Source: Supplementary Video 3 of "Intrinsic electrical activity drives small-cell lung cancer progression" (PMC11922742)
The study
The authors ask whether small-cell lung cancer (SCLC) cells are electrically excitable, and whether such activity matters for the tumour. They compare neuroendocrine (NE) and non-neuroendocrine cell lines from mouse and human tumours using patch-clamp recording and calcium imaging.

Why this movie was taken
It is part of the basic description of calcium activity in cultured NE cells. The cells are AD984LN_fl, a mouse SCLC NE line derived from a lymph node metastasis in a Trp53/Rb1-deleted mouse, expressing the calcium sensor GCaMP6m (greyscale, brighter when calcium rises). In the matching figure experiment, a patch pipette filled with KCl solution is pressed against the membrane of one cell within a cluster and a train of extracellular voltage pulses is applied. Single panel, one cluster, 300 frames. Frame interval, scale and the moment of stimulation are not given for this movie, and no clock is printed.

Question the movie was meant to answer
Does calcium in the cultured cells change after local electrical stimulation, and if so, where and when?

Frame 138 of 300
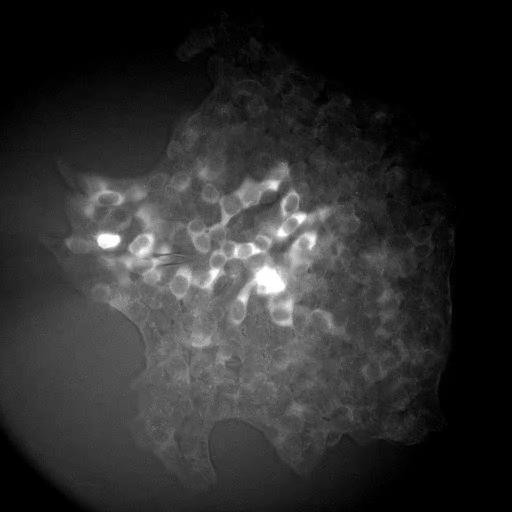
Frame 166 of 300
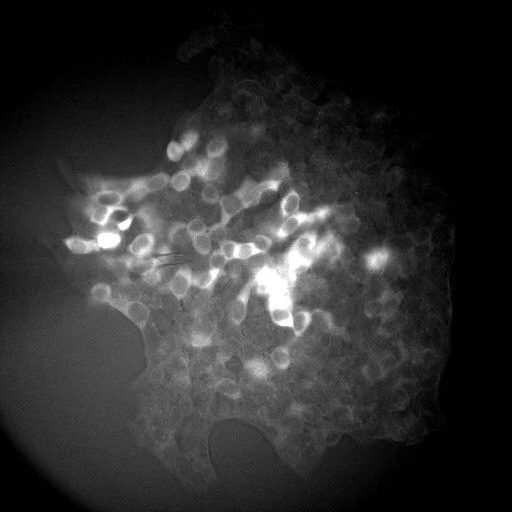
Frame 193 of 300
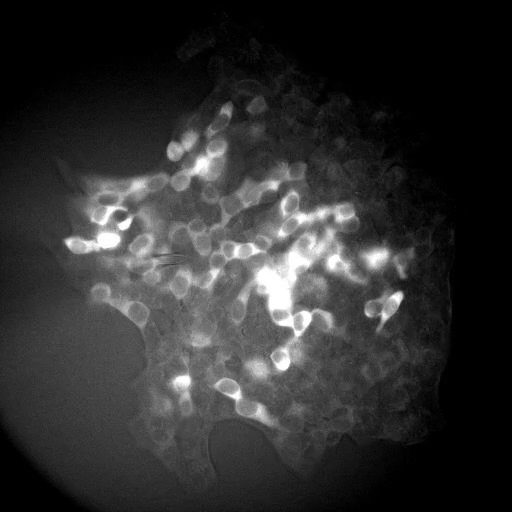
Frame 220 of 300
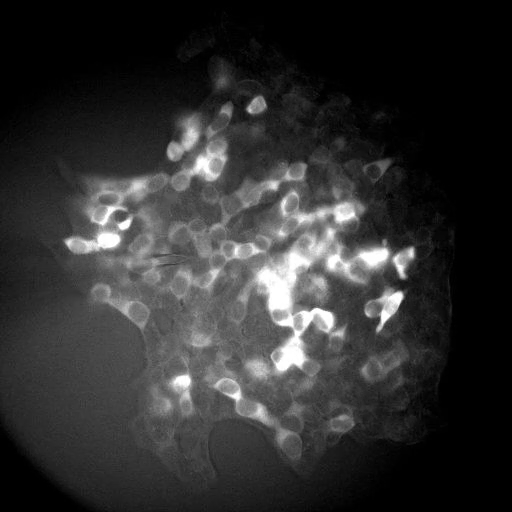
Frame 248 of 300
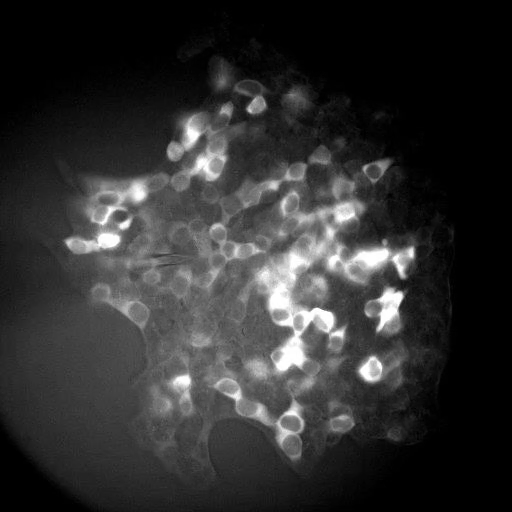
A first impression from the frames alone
A large territory beside the source barely responds while cells beyond it light strongly. Seen: many cells beyond the tip, behind it along the shaft and toward the upper edge respond, but the sheet just below the tip stays nearly uniform, with only faint local brightening, to the end. Strong responders appear beyond it near the lower notch at about frames 166-180. The territory is closer to the tip than many responders, so distance alone does not explain its silence. It also looks smoother, with fewer bright rings, than the responding sheet. Inference: it may contain less excitable cells, perhaps a different cell state such as flat non-NE-like cells, or cells with little GCaMP6m. A diffusible signal could cross it, or activity could travel around it. The notes mention single bypassed cells, not a contiguous silent area next to the source.

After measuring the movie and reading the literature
A mostly silent patch near the electrode
When a sheet of cultured lung-cancer cells is stimulated at one point, only about 3 of some 18 cells in a sector just below the electrode respond, against about 30 of 58 at the same distance elsewhere; cells just beyond the sector still light up, and why the patch is quiet cannot be told from this recording.

The cause of the silence could not be tested: this recording has no sensor calibration and no cell-type markers, and only one pipette-stimulated field is available.

What is seen is a real shortage of responders. In the sector just below the tip, 3 of roughly 18 cells respond, against 30 of roughly 58 at the same distance elsewhere; the totals are area estimates and the sector was chosen by eye. Silent cells there stay flat, and drift, saturation, repeated frames and dim light do not explain it.

The first reader overstated two points. The patch is broken by responders at frames 124, 132 and 175, and it holds rounded, ring-bearing cells whose resting brightness and texture resemble those of responders among them. Because cell-free ground nearby is already bright, equal brightness does not prove equal sensor.

Is so poor a sector surprising? If responders were scattered independently, fairly: p=0.01-0.09 depending on cell size and threshold, with the lower values after correcting for uneven light. If responsive cells clump mildly, no: p=0.05-0.36. The clump sizes were assumed. Responding pixels there also rise less than elsewhere despite stronger light, which speaks for a regional difference, although only three cells could be compared (p=0.26).

Timing gives a narrower result than I first drew. At 125-175 px behind the sector, 2 of 6 responders are later than the sheet-wide line; farther out, 4 of 5 are late, by about 26 frames on average. The signal therefore reaches cells just beyond, but free crossing and a partial detour are not separated, and responders inside the sector could act as stepping stones. The paper's own evidence for diffusible spread, waves over cell-free gaps, is cleaner (Fig. 1i).

Poorly responding areas also occur under superfused carbachol, in 2 of 5 hand-chosen areas of one movie, with brightness divided out. That shows that a wave failing to arrive is not required for such areas, but not why they exist.

Fig. 1f plots this field, including one cell just beyond the sector and none of the silent ones. The paper counts about 65% spontaneously active cells in this line. Partial, neighbour-correlated participation is known in biofilm signalling (PMC6907856), and ATP passing cell-free ground in astrocyte cultures (PMC5640625).

I favour locally clumped ordinary variability at 55%, a distinct cell state at 20%, and weak sensor or background at 18%. What is left as new is small: the place and count of one responder-poor sector.

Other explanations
(a) Patch of a distinct, less excitable or non-NE-like state: 20%. For: independent scatter disfavoured; non-NE cells are inexcitable; NE-to-non-NE switching exists in mouse SCLC lines. Against: ring-bearing rounded cells, same brightness and texture as responding neighbours. Untested: markers.
(b) Weak sensor or background dilution: 18%. For: cell-free ground nearby already reads 70-77 of ~110 counts, so equal total brightness (109 vs 112) is weak evidence of equal sensor; weaker rises in the sector. Against: noise is only 0.73 counts. Untested: ionomycin/high potassium.
(c) Local refractoriness or depression after the early event: 3%. Against: cells around the tip that were active early fired again; the sector fell only ~7 counts, consistent with bleaching.
(d) Signal blocked by the sector and carried round the right flank: 4%. For: 4 of 5 cells beyond 175 px late, and 3 of 4 directly behind late. Against: responders inside the sector at f124-132; 4 of 6 cells at 125-175 px not late. A detour for some cells is not excluded.

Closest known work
Nearest: PMC11922742 (source, opened): same field, partly active populations, waves over cell-free gaps; what remains new is only the location and count of a responder-poor sector inside the sheet (one field). PMC6907856 (opened, passages): biofilm signalling with ~43% participating cells and participation correlated between neighbours, the same clumped pattern; differs in organism and contact-like relay. PMC5640625 (opened, passages): astrocyte waves whose distal ATP signal was unaffected by removing cells; differs in using empty ground. PMC9110333 (opened, passages): NE to non-NE switching in mouse SCLC lines; calcium not the subject. PMC2857883 (not opened; listing only): ATP-dependent waves in lung and prostate cancer lines.

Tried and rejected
Saturation, drift, repeated frames; dim light; smooth morphology as a marker. My earlier claim that cells beyond fire on schedule without delay was too wide: it holds for 4 of 6 at 125-175 px, not for 1 of 5 farther out. My earlier claim that chance scatter suffices was too wide: correcting for light gives p=0.01-0.07 for independent scatter. Largest-empty-circle test found nothing, but blur and border limits shrink observed holes, so it is weak. Nulls use idealised cell lattices. One run returned no output and was repeated smaller.

